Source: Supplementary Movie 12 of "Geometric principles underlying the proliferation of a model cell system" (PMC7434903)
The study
The authors grow Bacillus subtilis L-forms (variants without a cell wall, which do not need the FtsZ division machinery) in microfluidic channels cast in agarose, and film their growth, chromosomes and division.

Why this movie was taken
It is part of a test of whether the amount of DNA in an L-form affects its division. L-forms of strain 4739 (LR2 ΩamyE::neo hbsU-gfp) were given the DNA replication inhibitor HB-EMAu (3 µg/ml in the methods), in liquid culture and then in the flowing medium, and filmed in narrow channels (narrow means under 1 µm wide in this paper; the exact width here is not stated). HU-GFP binds DNA and marks the nucleoids. Judging from the frames, the panels are bright field (left), HU-GFP (middle) and a merge with GFP in green (right). GFP brightness may be saturated to show dim signal. Experiments were normally run at 32 °C. No clock or scale bar is visible in the supplied frames, and the frame interval is not known.

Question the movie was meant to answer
How do L-forms in narrow channels grow and divide when DNA replication is inhibited, and where are any divisions relative to the nucleoids?

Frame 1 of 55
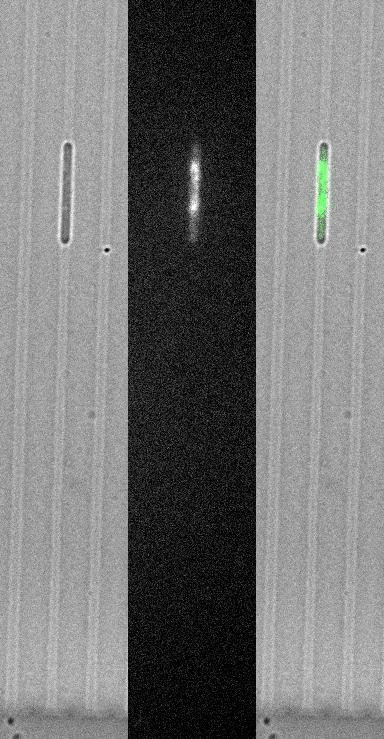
A single Bacillus subtilis L-form, a cell bounded only by its membrane, is growing inside a narrow agarose channel. With no wall to hold a shape, it takes its rod form from the channel, about eight to ten times longer than wide with rounded ends; unconfined L-forms are typically irregular or spherical. From other work, L-forms divide without FtsZ: they make excess membrane, so surface outgrows volume and the cell deforms until it pinches apart. In a narrow channel, the high surface-to-volume ratio is imposed by confinement.

Normally the chromosomes replicate and segregate as the cell elongates, spreading nucleoids along it. HB-EMAu blocks the replicative polymerase PolC, so DNA synthesis should stop while membrane and cytoplasm can still grow. The test is whether division then continues, and whether it falls in DNA-free regions.

At the start the cell is intact and unconstricted. HU-GFP marks DNA over roughly the middle half of the cell, with two brighter masses joined by continuous signal, probably two nucleoids or one partly segregated chromosome pair. The ends hold only faint HU-GFP, perhaps unbound protein or sparse DNA. The DNA already fills less than the full length, which fits inhibition before filming, but one frame cannot prove it.

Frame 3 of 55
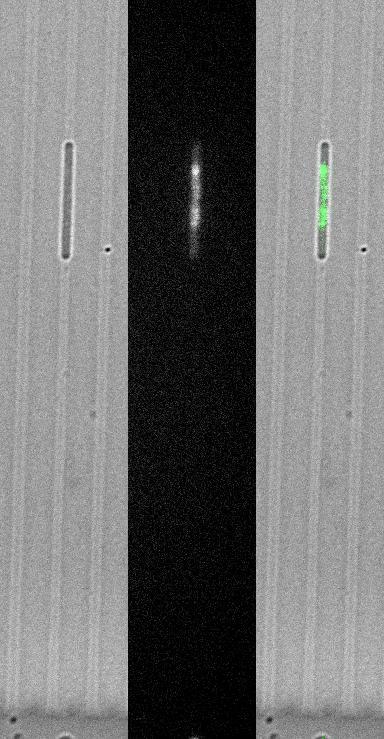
The L-form keeps growing with its replication machinery under inhibition: it has lengthened by roughly 15% at unchanged width and shows no constriction. One end has stayed put while the other advanced toward the channel mouth, but this does not mean growth is confined to that tip. The two HU-GFP masses have moved apart by about a fifth, and each keeps nearly the same fractional position along the cell, as expected if membrane and cytoplasm are added along the whole length and carry the DNA with them.

The DNA-rich region still spans only a little over half the cell, and the DNA-poor ends are lengthening slightly too. Its signal is more drawn out between the masses, and the mass nearer the channel mouth has faded relative to the other. Spreading of a fixed amount of DNA could explain this, and the separation alone cannot exclude some active segregation or residual replication. The overall dimming says little about DNA, because the empty channel darkens as well. So far, confinement holds the rod shape while growth continues without division.

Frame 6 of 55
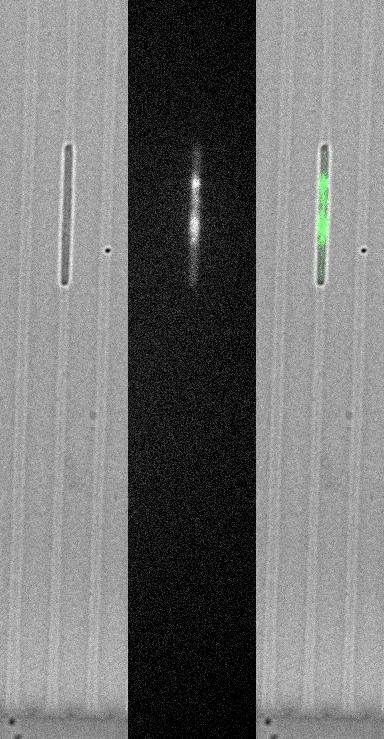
The L-form keeps elongating while its DNA no longer spreads in step. The cell has lengthened by about another 20% over three frames, still a smooth rod with no constriction, so membrane and cytoplasmic synthesis continue under HB-EMAu. The two HU-GFP masses have stayed about the same distance apart, and both have moved away from the stationary end. This corrects my suggestion that they simply separate in proportion to growth: here they behave more like one connected DNA body carried along the cell.

The DNA-rich stretch now covers about half the length, and the DNA-poor regions on both sides have lengthened, as expected if replication is blocked. The displacement from the stationary end suggests growth behind the DNA, although sliding of the nucleoid could contribute. The mass nearer the channel mouth again matches the other in brightness, so its earlier fading was not simple bleaching; DNA compaction or a focus change could explain this. The whole field has brightened too, so only this comparison between the two masses is informative.

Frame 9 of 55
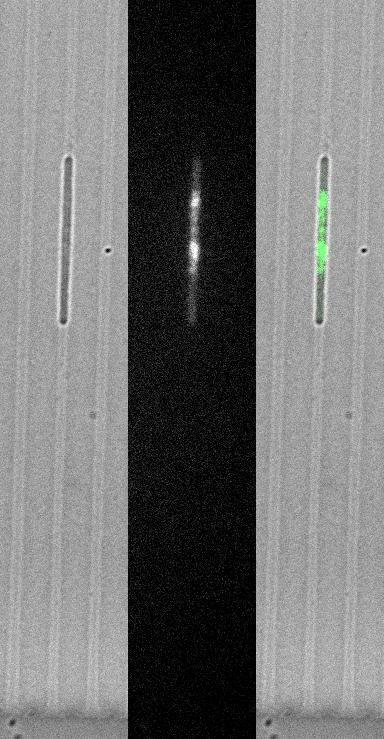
The L-form slides toward the channel mouth early in this interval and keeps elongating, ending almost a fifth longer and still a smooth, unconstricted rod. Its rear end, which I called stationary, has moved too, mostly in one short step before nearly settling. That end is therefore not firmly anchored, as expected for a wall-less cell held mainly by contact with the agarose. Part of the DNA's forward travel is whole-cell sliding.

Within the cell, the HU-GFP masses have separated by a little over a tenth, with dimmer, patchier signal still linking them. My earlier picture of one body of fixed length was too rigid; the DNA seems able to stretch or spread partly with growth. The regions beyond the masses lengthened more, especially toward the mouth, which fits continued growth around a limited amount of DNA. Signal is still found over only about half the cell, and neither the DNA-poor ends nor the bridge has begun to pinch.

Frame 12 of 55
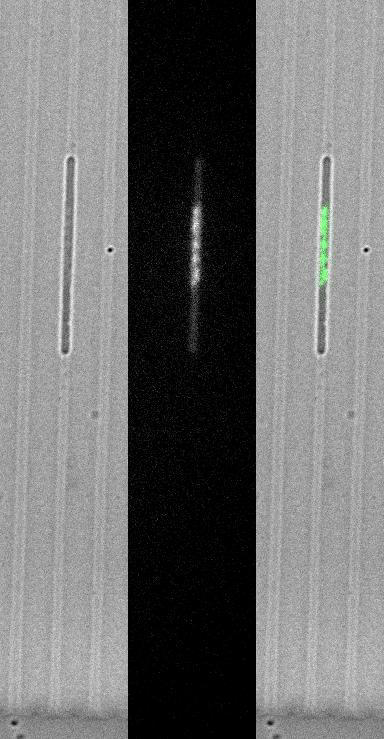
The L-form keeps making membrane and cytoplasm around an essentially fixed length of DNA. It has lengthened steadily by about 17%, but the HU-GFP stretch is no longer than before and now fills about 40% of the cell instead of half. Both DNA-poor ends have grown by roughly a third. This is the clearest sign so far that replication is blocked while growth is not. The DNA stays at nearly the same fractional position, slightly behind mid-cell, as expected if material is added on both sides of it. The rear end slipped back briefly, then returned, so the cell is still only loosely held.

Inside the nucleoid, the two bright masses have given way to a chain of smaller, more even patches. My reading of two separating masses was probably too firm: this could be one connected DNA body, or several overlapping chromosomes, shifting in compaction. The dimmer signal is weak evidence for loosening, because the empty channel darkens as well. No constriction has formed, even in the long DNA-poor ends.

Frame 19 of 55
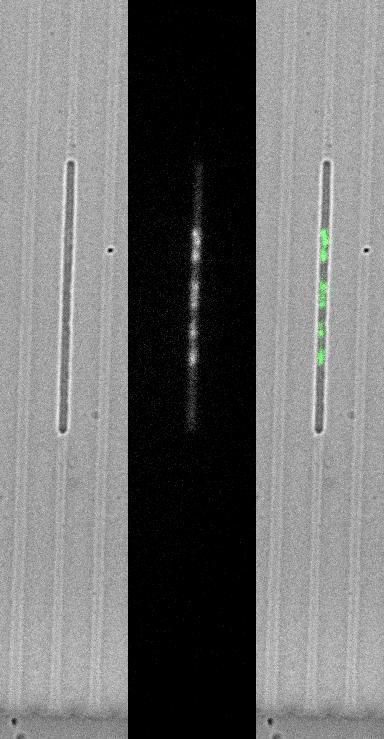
The L-form keeps elongating as a smooth rod, about 35% longer, but its DNA now spreads faster than the cell grows. The HU-GFP stretch lengthens by roughly 70%, from 40% to half of the cell. My "essentially fixed length of DNA" therefore held only briefly.

The chain opens into about four clusters separated by dimmer signal, with the front clusters moving furthest toward the channel mouth. The DNA-poor front end hardly changes in length; the rear one grows at first, then nearly stalls, leaving the two about equal and the DNA centred in the cell. Growth alone would at most stretch the DNA in proportion, so the chromosomes are probably unfolding or separating too. Copies made before the block could be pushed apart by segregation proteins or polymer repulsion; crowding in the cytoplasm could centre them. Residual replication remains possible, because HU-GFP length does not measure DNA amount. No constriction is visible, either between clusters or in the DNA-poor ends.

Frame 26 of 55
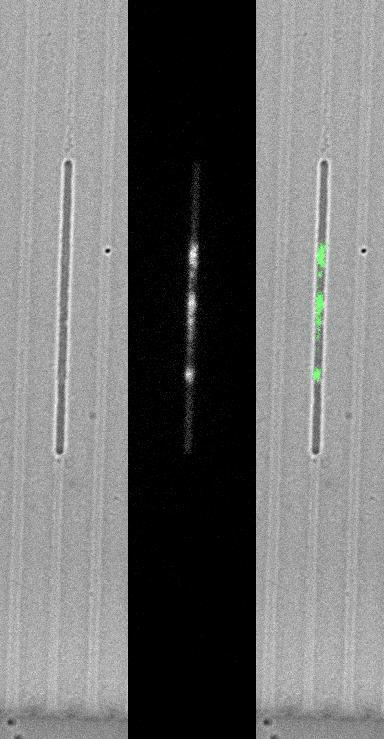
The L-form has divided despite replication inhibition, pinching off through its DNA-poor front end. The cut comes in a single frame step from a tip that showed no constriction, so abscission is fast relative to growth. The two pieces together are about as long as the growing parent should be, so little cytoplasm was lost. The small daughter, about a sixth of the total, carries only faint HU-GFP and no visible nucleoid. It shows no clear growth and is carried toward the channel mouth, probably by fluid movement, disappearing within a few frames.

The DNA-containing cell keeps growing, by about a quarter since division, and now exceeds its pre-division length. Its DNA-poor front has more than doubled, making another DNA-poor end. The HU-GFP stretch is hardly longer, so the rapid spreading has stopped; its foremost cluster is now well separated from the rest. Excess surface can probably drive division here without new DNA, with the nucleoid perhaps disfavouring pinching where it lies, though one division cannot show that.

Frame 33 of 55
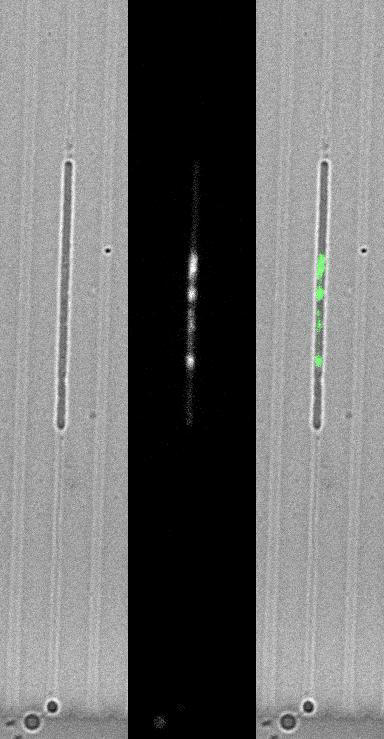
The L-form has divided a second time without new DNA, again through its DNA-poor front. Between consecutive frames the cell was cut at or just ahead of the leading edge of the foremost HU-GFP cluster, and that cluster drew back by about one cell width in the same step. The released piece, about a quarter of the length, has only faint HU-GFP. This repeat fits division driven by excess surface, with the nucleoid perhaps biasing where it occurs, though neither is measured here. That daughter moved toward the channel mouth; a round body seen there later may be it, released from confinement, but its identity is unproven.

The parent then grew by about a fifth, regaining roughly 90% of its former length. Almost all the net extension was at its front, rebuilding the DNA-poor end. Meanwhile the HU-GFP stretch shortened by about 20%, mostly within three frames, then held steady; the DNA's spreading is therefore reversible. Loss of cytoplasm or pressure changes at division may have let the chromosomes recoil. Small remnants, probably membrane, now lie behind the rear end, which may therefore shed vesicles without making a large cut. A slight narrowing may be appearing in the regrown front, but it needs confirmation.

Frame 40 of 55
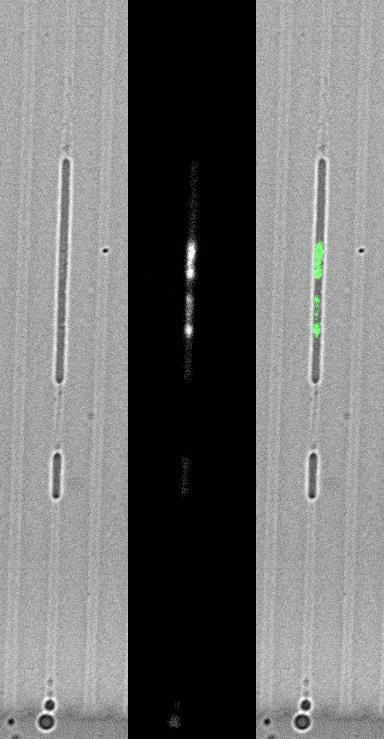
The L-form has divided a third time under the replication block, again cutting its DNA-poor front, about one cell width ahead of the foremost HU-GFP cluster. The cut fell within one frame step, and the two pieces together roughly match the parent's length. It came inside the slightly narrowed stretch I suspected, which was about 8% thinner than its surroundings just before. A similar stretch at this place was already faintly narrow before the previous cut, so it could be a shallow constriction of the cell or simply a tight spot in the channel. The new daughter, under a fifth of the total, carries only faint HU-GFP. It drifted toward the channel mouth, then stopped, and shows no growth, as expected for a cell probably lacking a chromosome.

The HU-GFP stretch was steady beforehand, shortened by about a twentieth in the cut step, then kept shrinking over the next four frames to end about a fifth shorter. The foremost cluster again drew back as the cell was cut. This repeat supports DNA recoil after division, perhaps as pressure or crowding changes, but most of it is gradual. The DNA-containing cell has not measurably lengthened since, so its DNA-poor front is being restored mainly by DNA retreat. Growth may be faltering, or merely pausing.

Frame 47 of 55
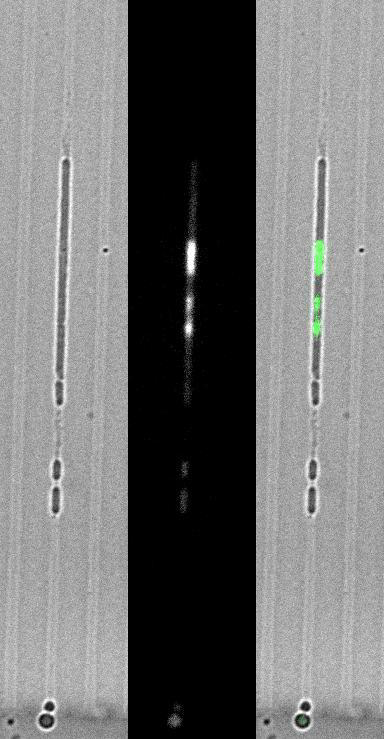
The L-form and one of its DNA-poor daughters both divide, so pinching here needs neither ongoing replication nor, apparently, a nucleoid in the cell. The parent first resumed growing, so its slowdown was a pause: with the new piece included, its lineage is about 10% longer, nearly all at the DNA-poor front. A sharp cut then appeared within one frame step, releasing about a tenth of the length, still touching. Unlike the last two cuts, it lies well ahead of the foremost HU-GFP cluster, by about three cell widths. Yet it leaves a parent within about 5% of the length left by those two cuts, and at nearly the same place in the channel. The DNA retreated and the cut site did not, so cell length, or a local feature of the channel, may set the site more than the DNA's edge does.

The earlier daughter, after at most slight growth, split into two unequal pieces in one frame step. It probably inherited enough membrane and metabolism to deform and pinch. A fine membrane link between the pieces could be too thin to see.

The HU-GFP stretch kept its length, so DNA recoil does not follow every division. Its rear mass looks brighter and more even, but the DNA-poor cells brightened too, so this is not evidence of new DNA.

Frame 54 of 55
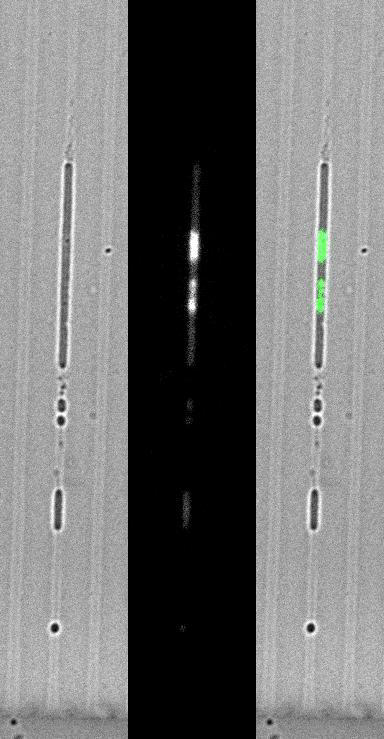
The L-form is no longer gaining length: its DNA-containing cell shortens by about 7%, in one early step and one late one, while membrane keeps splitting off at its front. The piece just released divides within one frame step into two short bodies about as long as wide, and tiny vesicles collect between them and the parent. Surface is probably still in excess over volume, though vesicle loss, shrinkage or failing synthesis could all contribute to the shortening. None of the new pieces shows a nucleoid.

The HU-GFP stretch shortens by about 12%, mostly within one early step as the parent's front drew back, then stays short and lies nearer the rear. My earlier exception to DNA recoil may therefore have been only a delay.

The two older daughters move close together and, one frame step later, are a single wider rod. Its length is shorter than theirs combined, but its visible area and faint HU-GFP roughly match the pair, so they have most likely merged rather than one being lost; it then narrows and lengthens. Either two separate membranes fused, or the earlier split had left a fine connection that reopened. A pinch seen here is therefore not always final. At the channel mouth, one body seems to push a smaller piece into the channel; the large round body then disappears, by lysis or washing away, and a small one drifts inward.

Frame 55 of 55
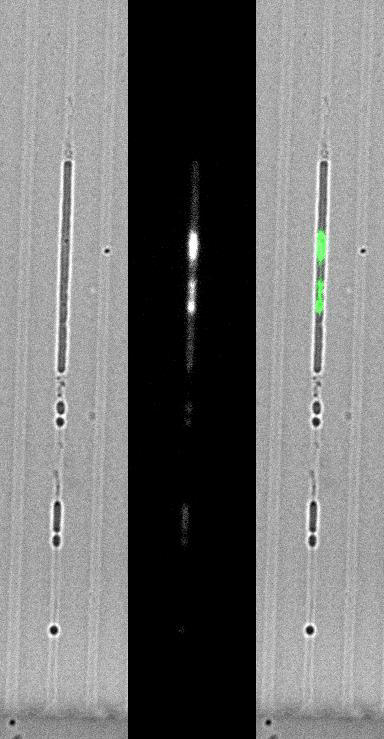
A DNA-poor daughter of the L-form pinches again, while the DNA-containing parent roughly holds its length. Within this one frame step the rod nearer the channel mouth divides into a longer and a much shorter piece. Together they are about a tenth longer than the rod was and slightly thinner, so the daughter is still drawing out as it pinches, which raises its surface relative to its volume even without clear growth. Both pieces carry only faint HU-GFP, without a visible nucleoid, so this is further evidence that pinching needs neither ongoing replication nor, apparently, a nucleoid in the cell. The rod also shifted toward the mouth, leaving small membrane remnants behind it, so flow or contact with the agarose could have stretched it and helped the cut. Whether the cut is complete cannot be told from one frame.

The parent lengthens by about 3%, but this only undoes the dip of the frame before, so it is not evidence that growth has resumed. Its HU-GFP stretch stays the same length, now about 40% of the cell. Across the movie, growth and repeated division continue under the block, although the parent's growth has stalled by the end, and each of its visible cuts falls in a DNA-poor region. That fits division driven by excess surface with some nucleoid bias, though one lineage cannot prove it.

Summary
The L-form, a wall-less cell moulded into a rod by its channel, keeps growing and dividing under a replication inhibitor. From frames 1 to 19 it lengthens as an unconstricted rod, and by frame 26 it is nearly three times its starting length despite one division. Membrane and cytoplasmic synthesis therefore continue, while HU-GFP-marked DNA occupies only about 40–55% of the cell. Long DNA-poor regions form at both ends. In an untreated movie from the same paper, the same strain in narrow channels carries spaced nucleoids almost to its tips, so these DNA-poor ends fit the inhibitor.

Between frames 19 and 20 the DNA-poor front, toward the channel mouth, pinches off. Further front cuts come at frames 27, 36 and 45, each within one frame step. The DNA-containing cell regrows between cuts but stops gaining length after about frame 47. Its DNA spreads before the first cut, then shortens after the second and third cuts and again at frame 49. Pieces without visible nucleoids split again at frames 47, 48 and 55, but one pair most likely merges back at frame 53, so not every pinch is final. From other work, excess membrane drives such FtsZ-independent pinching (PMC5390494); this movie fits that but does not measure it. The frame interval is unknown, so no rates follow.

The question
The movie answers partly. For this lineage, it shows clearly that growth and division continue in the inhibitor, and that all four visible cuts of the DNA-containing cell fall in its DNA-poor front (frames 20, 27, 36 and 45). The second cut lies at the leading edge of the foremost HU-GFP cluster, the third about one cell width ahead and the fourth about three, so the DNA edge does not set an exact site. The last three cuts leave a parent of nearly constant length, ending at nearly the same place in the channel. Pieces without visible nucleoids also pinch (frames 47, 48 and 55). The movie does not show that the nucleoid blocks pinching, or how complete the replication block was: there is one lineage, no untreated cell here and no measure of DNA synthesis. In walled cells this inhibitor stops PolC, but the origin region may still over-replicate (PMC5627055).

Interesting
1. Every parental cut is at the front, although the rear DNA-poor end is similarly long (frames 26 and 55) and leaves only small remnants, probably membrane, behind it. The last three cuts share one place, where the cell was slightly narrow before the second and third. Freedom to move, flow or a tight spot in the agarose may matter as much as DNA absence. Confidence: high in the pattern, low in the cause. Test: many cells, reversed flow, channels open at both ends.

2. The nucleoid stretch shortens after several divisions, by about 20% after the second and third. Pressure or crowding changes, or loss of membrane tethers, could let DNA recoil. Confidence: moderate; the timing varies and dim DNA could be missed. Test: faster imaging with a DNA dye, osmotic shifts, laser cutting of DNA-poor ends.

3. Daughters without visible nucleoids pinch with little clear growth, and one pair most likely rejoins (frames 47–55). They may inherit excess membrane, or keep making lipid from inherited enzymes, and some pinches may leave a fine connection. Confidence: good that they pinch and rejoin, low on the source and on whether cuts are complete. Test: membrane dye to measure surface and volume, bleaching one half to test for a link, and inhibiting fatty acid synthesis after separation.

